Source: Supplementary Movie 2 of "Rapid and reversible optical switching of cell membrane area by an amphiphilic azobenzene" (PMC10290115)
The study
The authors add Azo-SO3H, a small amphiphilic azobenzene, to living cells and test what it does to the cell membrane when light switches it between two isomers. UV (365 nm) converts the E-isomer to Z; visible light (490 nm) converts it back.

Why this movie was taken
It belongs to the micropipette aspiration experiments on freshly drawn human red blood cells, done in the presence of Azo-SO3H. A glass pipette (inner diameter about 2.1 µm, at left) holds one cell by a low suction set by the height of a water reservoir. Most of the cell sits outside the tip, at right; a small part, the "tongue", is inside the pipette and has a rounded end. Single panel, greyscale, with no fluorescent marker described for it. The text at top left gives the illumination state: "initial" (E-isomer, before switching), and later labels such as "vis". Scale bar 4 µm. The camera interval is given as 75 ms for these experiments, but no clock is printed and playback speed is not stated; many frames are duplicates.

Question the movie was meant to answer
Does changing the light affect the membrane of the aspirated cell, inside and outside the pipette, and if so how fast and is it repeatable?

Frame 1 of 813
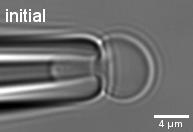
The red cell is held between suction and the resistance of its own membrane, before any switching. It has no nucleus or internal filament scaffold, so its mechanics come from a lipid bilayer anchored to an elastic spectrin network around fluid haemoglobin. From other work, this membrane bends and shears easily but resists area expansion, and osmotic balance keeps volume nearly constant over short times. Red cells normally carry much more membrane than a sphere of their volume needs, and suction draws this slack into the pipette. The tongue therefore acts as an area gauge: at fixed volume and suction, small area gains lengthen it.

Here the tongue reaches about 6 µm past the mouth, filling the bore and ending in a rounded cap. The outer body, about 7.5 µm across, is a smooth, flat-backed dome seated on the glass. In companion recordings with Azo-SO3H, unaspirated cells are spiculated before switching, and suction pulls one such cell smooth within a fraction of a second. The lack of spicules here therefore probably means that suction has taken up most of the slack, not that the membrane is free of the compound.

Azo-SO3H is in its E form. From other work, amphiphiles can turn red cells into such spiculated echinocytes (PMC6474605), which suggests that E sits mainly in the outer leaflet. Switching to the bent, more polar Z form could change the area it occupies, leaflet balance or membrane tension, and the tongue and outer contour should report this. One frame cannot show whether the cell is at equilibrium.

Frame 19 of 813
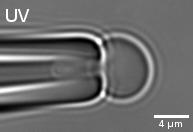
The membrane stays in mechanical balance through the baseline and the first few frames after the label changes to UV. The tongue cap remains about 6 µm inside the mouth and the outer dome keeps its width and smooth contour. The cap edge and the cell's flat back fade, but the same fading appears and reverses before UV, alongside changes in the glass, so it reflects focus rather than remodelling.

This short baseline suggests the cell was near equilibrium, with suction matched by membrane tension and no obvious creep. At constant volume, a 1% area gain should lengthen the tongue by roughly 0.3 µm, which would show, so any expansion so far is probably smaller.

An azobenzene molecule isomerises within picoseconds, but converting the whole population depends on the light dose. Too little Z isomer may have formed, or the membrane's response may lag; these frames cannot yet show that the membrane is insensitive.

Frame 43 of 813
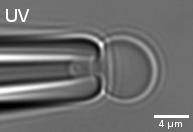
The aspirated membrane responds to UV by pulling back out of the pipette. The tongue holds at about 6 µm until roughly frame 29, loses about 1.5 µm by frame 31, then slows and settles near 4 µm from about frame 35. In the same step the outer body rounds up: it extends about 0.35 µm further from the mouth and becomes about 0.3 µm narrower. That is the shape expected if haemoglobin returns from the tongue into a body enclosed by less membrane.

At fixed suction and volume, a shorter tongue means less membrane area, perhaps several percent by the earlier estimate. This argues against net expansion by bent Z molecules; the more polar Z isomer has probably left the membrane, so the taut cell expels its tongue. A suction drop or swelling could mimic this, so reversal under visible light is the test. Clearer glass and cell-back edges partly reflect focus.

The initial quiet was not insensitivity; it may be a true lag or a label that precedes the effective light. The step-then-plateau suggests a new balance, but its duration in seconds is uncertain.

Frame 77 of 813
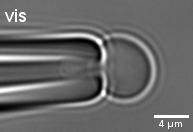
Visible light reverses the UV response: the membrane gains area, first as slack outside the pipette and then as a longer tongue. After the label changes, the cell holds its UV shape through frame 66, again showing a lag. By frame 71 the outer dome has gone limp and folded, while the tongue is still near 4 µm. By frame 77 the outer body is smooth and taut again, and the tongue has lengthened by about 1 µm.

This order suggests that area appeared faster than suction could draw it past the mouth, so tension collapsed and the outer membrane buckled. Drag and the spectrin network probably limited the uptake. As Z returns to E, Azo-SO3H probably re-enters the outer leaflet, though a larger footprint per molecule could also contribute.

Reversal timed to the light makes a chance suction drop or swelling unlikely. The tongue remains short of its original 6 µm, so recovery is partial or still under way.

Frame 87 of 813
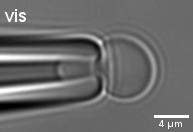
The aspirated cell settles into a new balance under visible light. Most of the tongue's regrowth was over by frame 77. Since then its cap has advanced at most 0.2 to 0.3 µm, mainly by frame 80, and it now holds about 5.3 µm inside the mouth. The sharper cap and flat back reflect focus. The outer dome stays smooth and round, with no return of the folds, so suction has taken up the slack and membrane tension again balances it.

The tongue has regained roughly two-thirds of the length it lost under UV, and the remaining shortfall corresponds to about 2% of membrane area by the earlier estimate. If Z leaves and E re-enters the bilayer, the quick return followed by a plateau suggests that most, but not all, of the Azo-SO3H is back. Visible light probably leaves some Z at its photostationary state, or some molecules diffused away. Slow creep cannot be excluded over so few frames; later cycles will show whether this length is the repeatable visible-light state.

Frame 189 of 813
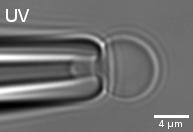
The red cell repeats its response, cycling between two membrane states, and its outer membrane again goes slack when visible light acts. Under a second UV exposure the tongue holds at about 5.3 µm at frame 104, retreats abruptly by frame 107 and reaches about 3.8 µm by frame 121, while the dome stays smooth and taut and moves about 0.2 µm outward.

Under visible light the smooth short-tongue shape lasts until frame 137. The dome then sags and buckles from frame 139 to 149, a longer slack phase than in the first recovery, while the tongue gains only about 0.3 µm. At frame 151 the dome is tightening, with a pucker at the mouth, and by frame 155 it is round again and the tongue is near 5 µm. Area therefore appears outside before suction pulls it past the mouth; drag, wall adhesion or the spectrin network may hold it back. A third UV exposure returns the tongue to about 3.8 µm by frame 189, again without folds.

Both later UV strokes are about 1.5 µm, against 2 µm for the first, and the tongue never regains 6 µm. Some Z probably persists under visible light. Repeated recovery argues against progressive membrane shedding or lysis, and fits Azo-SO3H leaving and re-entering, although area change within the bilayer remains possible.

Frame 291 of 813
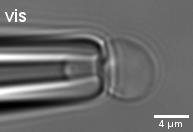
The red cell completes two more visible-light recoveries in this interval, and its membrane goes slack before the tongue regrows both times. Under visible light the tongue is still about 3.8 µm at frame 206. The dome buckles at frames 215 to 219 while the tongue gains only about half a micrometre, tightens at frame 221 with a pucker at the mouth, and the tongue reaches about 4.7 µm by frame 223 and 5 µm by frame 240. UV then pulls it back to about 3.7 µm by frame 257 with the dome smooth throughout, and it holds there at frame 274.

Under visible light again, the dome loses its round outline at frame 287 and is clearly folded and sagging at frame 289. By frame 291 the folds have almost gone, the tongue has jumped to about 4.6 µm, and a pucker remains beside the mouth, where the surplus is probably being drawn in.

Stronger suction alone would lengthen the tongue while keeping the dome taut, so new membrane area is the better explanation. E-isomer probably re-enters the outer leaflet faster than membrane is drawn past the mouth.

The UV stroke here is about 1.5 µm, no smaller than the last two, so the response shows no fatigue.

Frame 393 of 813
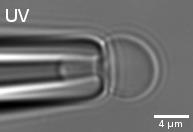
The red cell completes another contraction and re-expansion, and slack again precedes tongue regrowth. By frame 308 suction has drawn the puckered surplus past the mouth. The outer dome is smooth again and the tongue is near 5 µm, even though UV has just returned. At frame 325 the tongue is caught retreating at about 4.6 µm, and by frame 342 it is down to roughly 3.6 µm.

Visible light still shows that short tongue under a smooth dome at frame 359. At frame 361 the dome sags and puckers, and by frame 363 it is nearly smooth, with a bright pucker at the mouth and the tongue lengthening past 4.4 µm. It reaches about 4.9 µm by frame 376 and about 5.1 µm at frame 393, early in the next UV exposure. This slack phase lasts only a few frames, shorter than in the first recoveries, so the surplus is taken up sooner.

The outer membrane shows no folds in mid-retreat, unlike its buckling before regrowth. That asymmetry fits area loss under UV keeping the cell taut, whereas area gain under visible light briefly outruns suction. Z leaving and E re-entering the outer leaflet would probably do this, but a footprint change within the bilayer would look similar. The strokes remain near 1.5 µm.

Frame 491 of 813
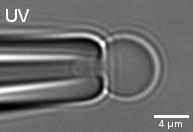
The red cell completes another full cycle, with membrane area set by the light rather than by how long the cell has been held. UV shortens the tongue from about 5.1 to 3.7 µm by frame 409, and that short form is still present at frame 426 under visible light. At frame 435 the outer dome briefly buckles while the tongue has barely begun to grow, and by frame 437 it is smooth and the tongue is near 4.7 µm. The tongue reaches about 4.9 µm by frame 442 and about 5 µm at frame 458. In the next UV exposure it is mid-retreat at 4.3 µm at frame 475 under a smooth dome, and reaches 3.7 µm by frame 491, where the faint cap is a focus effect.

A stroke of about 1.4–1.5 µm corresponds to roughly 5% of cell area. From other work, red cell membranes usually rupture after about 3–4% elastic stretch, so a stretch of this size probably would not survive cycling. A change in relaxed area, from Azo-SO3H leaving and re-entering or changing its footprint, fits better. The slack dome at frame 435 agrees: an elastically stretched membrane would be taut, not folded, as its area rose. The steady endpoints further weaken fatigue.

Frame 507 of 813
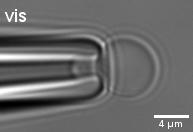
The cell stays in its UV-contracted state while the light label changes. The tongue is already at its UV endpoint, about 3.7 µm, and does not creep further before the label switches at about frame 496. It then stays within measurement error of that length through frame 507, even though visible light is marked as on.

The outer dome keeps its width and round outline and shows no folds. Its contour looks thinner in the last frame, as it has in earlier taut plateaus, so this is focus and not loss of tension.

Each molecule switches far faster than this, so the wait could reflect the dose needed to convert enough Z to E, the time for E to re-enter the outer leaflet, or membrane held back at the glass. The smooth dome makes the last less likely as the main cause, because area gained but held back at the mouth should show as slack outside. The label may also simply precede the effective light: in a companion recording of unaspirated cells, a similar delay after UV does not shorten consistently as UV power rises. If area is returning, it is still too little to slacken the dome or let suction draw more in.

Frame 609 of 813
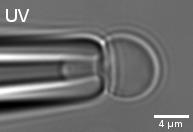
The red cell runs through two re-expansions and the contraction between them, and each gain of area starts as slack outside the pipette. At frames 509 to 513 the dome sags and folds while the tongue creeps from 3.7 to about 4.1 µm. By frame 515 the folds have almost gone, a pucker sits at the mouth, and the tongue reaches 4.9 µm by frame 524. It is near 5.1 µm at frame 541, with UV already on, then back at 3.7 µm by frame 558 with the dome smooth. It keeps that length at frame 575 under visible light.

The dome buckles again at frame 583, more briefly, with its surplus gathering at the mouth by frame 585. The tongue regrows to about 4.8 µm by frame 592 and is near 4.9 µm in the current UV exposure, before any clear retreat.

Tension therefore seems to collapse as area returns and to recover once suction has drawn the surplus in. E-isomer re-entering the outer leaflet would probably add area quickly enough for this, with drag at the mouth delaying uptake.

Contraction to the same length argues against lasting membrane loss. Repeated exit and re-entry of Azo-SO3H would explain this, but tongue length alone cannot exclude a footprint change within the bilayer.

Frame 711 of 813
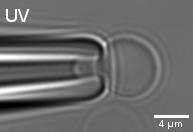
The red cell contracts, re-expands and contracts again, returning to the same two membrane areas. UV shortens the tongue from about 4.9 to 3.8 µm by frame 626, and it stays near 3.7 µm at frame 643 with UV still on. Under visible light the dome is smooth at frame 655, sags and puckers at frame 657, and is almost round again at frame 659 with a pucker at the mouth. The tongue reaches about 4.7 µm by frame 660, then only 0.2–0.3 µm more is added, reaching roughly 5 µm at frame 694, before the renewed UV has acted. By frame 711 it is back near 3.7 µm, without folds on the way.

The hold under UV suggests that Azo-SO3H reaches a balance between membrane and medium rather than draining away steadily. The brief slack and fast-then-slow regrowth fit rapid E re-entry approaching a new balance, with spectrin or wall drag possibly slowing uptake. Because Azo-SO3H is present outside the cell, the medium could act as a reservoir, explaining why recovery does not fade, though a footprint change within the bilayer would also be reversible.

A neighbouring cell, probably another red cell, drifts beneath without evident effect.

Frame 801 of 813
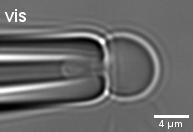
The red cell completes its last recovery and then holds its visible-light state. At frame 726 visible light is on but the tongue is still at its 3.7 µm UV length. At frames 731 to 733 the outer dome loses its round outline and puckers, first over the body and then beside the mouth, before it is taut again at frame 735. By frame 741 the tongue has reached about 4.8 µm, and over the next 60 frames it adds only about 0.3 µm, ending near 5.1 µm. Part of that small gain may come from the focus shift that blurs the cell's back.

Slack followed by uptake fits area returning before suction can draw it in. This appears to be the longest visible exposure, yet the tongue stays short of its original 6 µm. That makes too little recovery time a weaker explanation for the deficit of roughly 3% in area. Some Azo-SO3H probably remains Z at the visible photostationary state, leaving less E in the bilayer than at the start. A one-time loss of molecules or membrane during the first contraction also remains possible.

The smooth dome and intact tongue show that the membrane survived the cycling without visible lysis. Reversible area change is well supported; exchange with the medium remains an inference.

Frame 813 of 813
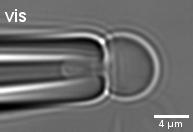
The red cell holds its visible-light state to the end of the movie. The tongue stays at about 5.1 µm, its cap moving no more than the measurement error, and the outer dome remains smooth and equally wide. Small changes in the cap and the cell's flat back come and go with focus.

Suction and membrane tension therefore appear balanced, with no measurable net area still being added. The small late gain seen up to frame 801 has levelled off or become too slow to detect over these few frames. This modestly supports a true plateau short of the original 6 µm, probably because some Z isomer persists under visible light, although a one-time loss of membrane or Azo-SO3H during the first contraction would look the same.

Across the movie, the membrane reversibly loses area under UV and regains it under visible light. Tongue length cannot show whether Azo-SO3H leaves and re-enters the outer leaflet or changes its footprint there.

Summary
The red cell balances suction against membrane tension. At constant volume, its tongue therefore gauges membrane area, lengthening as area grows and shortening as it falls. The tongue starts at about 6 µm. Under the first UV exposure it holds until about frame 29, then retreats to about 4 µm by frame 35, and the outer body rounds up. Visible light leaves the outer membrane slack and folded at frames 67–71. By frame 77 the dome is taut again, with most of the tongue's regrowth done, and the tongue settles near 5.3 µm. Nine more UV exposures, roughly 70–80 frames apart, shorten it to about 3.7 µm, and visible light returns it to about 5 µm, each time after a brief slack phase. It ends near 5.1 µm, with the dome smooth and no sign of lysis. Z-isomer probably leaves the outer leaflet and E re-enters, but a footprint change would look similar. In a companion recording with Azo-SO3H, unaspirated cells are spiculated before UV and under visible light, and many turn smooth under UV, which fits E filling the outer leaflet.

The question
The movie answers this partly. Light clearly and repeatably changes the aspirated membrane: UV pulls the tongue back (frames 31, 121, 189, 558, 711) and visible light extends it (77, 155, 376, 741). Outside the pipette, the dome bulges slightly under UV and buckles in all ten visible recoveries (67–71, 139–149, 215–219, 287–289, 361, 435, 509–513, 583, 657, 731–733). Speed is answered only relatively: after a wait of usually 10–15 frames from the label, most of a UV retreat takes about 4–8 frames. A visible recovery has a slack phase of a few to about 12 frames, then most of the regrowth within several frames. True rates need timestamps. Area change is the best explanation, because rapid light-locked swelling or suction changes are unlikely, and suction alone would not slacken the dome. Neither volume nor molecular exchange was measured, and no cell without Azo-SO3H is shown.

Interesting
First, the opening contraction is unique: about 2 µm, against 1.4–1.6 µm later, and the tongue never regains 6 µm. Persistent Z at the visible photostationary state is likely, but a one-time loss of membrane or Azo-SO3H is possible (moderately sure). Test by starting from a visible-adapted state, or by letting the cell relax thermally to E in the dark.

Second, slack outside precedes regrowth inside in every visible recovery and never appears in UV retreat (very sure). While the dome is limp the tongue mostly creeps; it then jumps as a pucker is drawn in at the mouth. The slack phase is longest in the first three recoveries and usually brief later. Area may return faster than spectrin and wall friction let it enter, or one-sided E insertion may bend the membrane outward as it does in spiculated free cells (less sure of the cause). Test with timestamped imaging at several suctions, with coated pipettes, and in spectrin-free vesicles.

Third, each response appears to wait before moving, but the dome shows no slack during the wait, so pinning at the mouth is not its main cause. In the companion recording the wait after UV does not shorten consistently as UV power rises from 2% to 100%, so light dose is a doubtful cause and label timing a likely one (low confidence). Test by recording the shutter signal with the images.

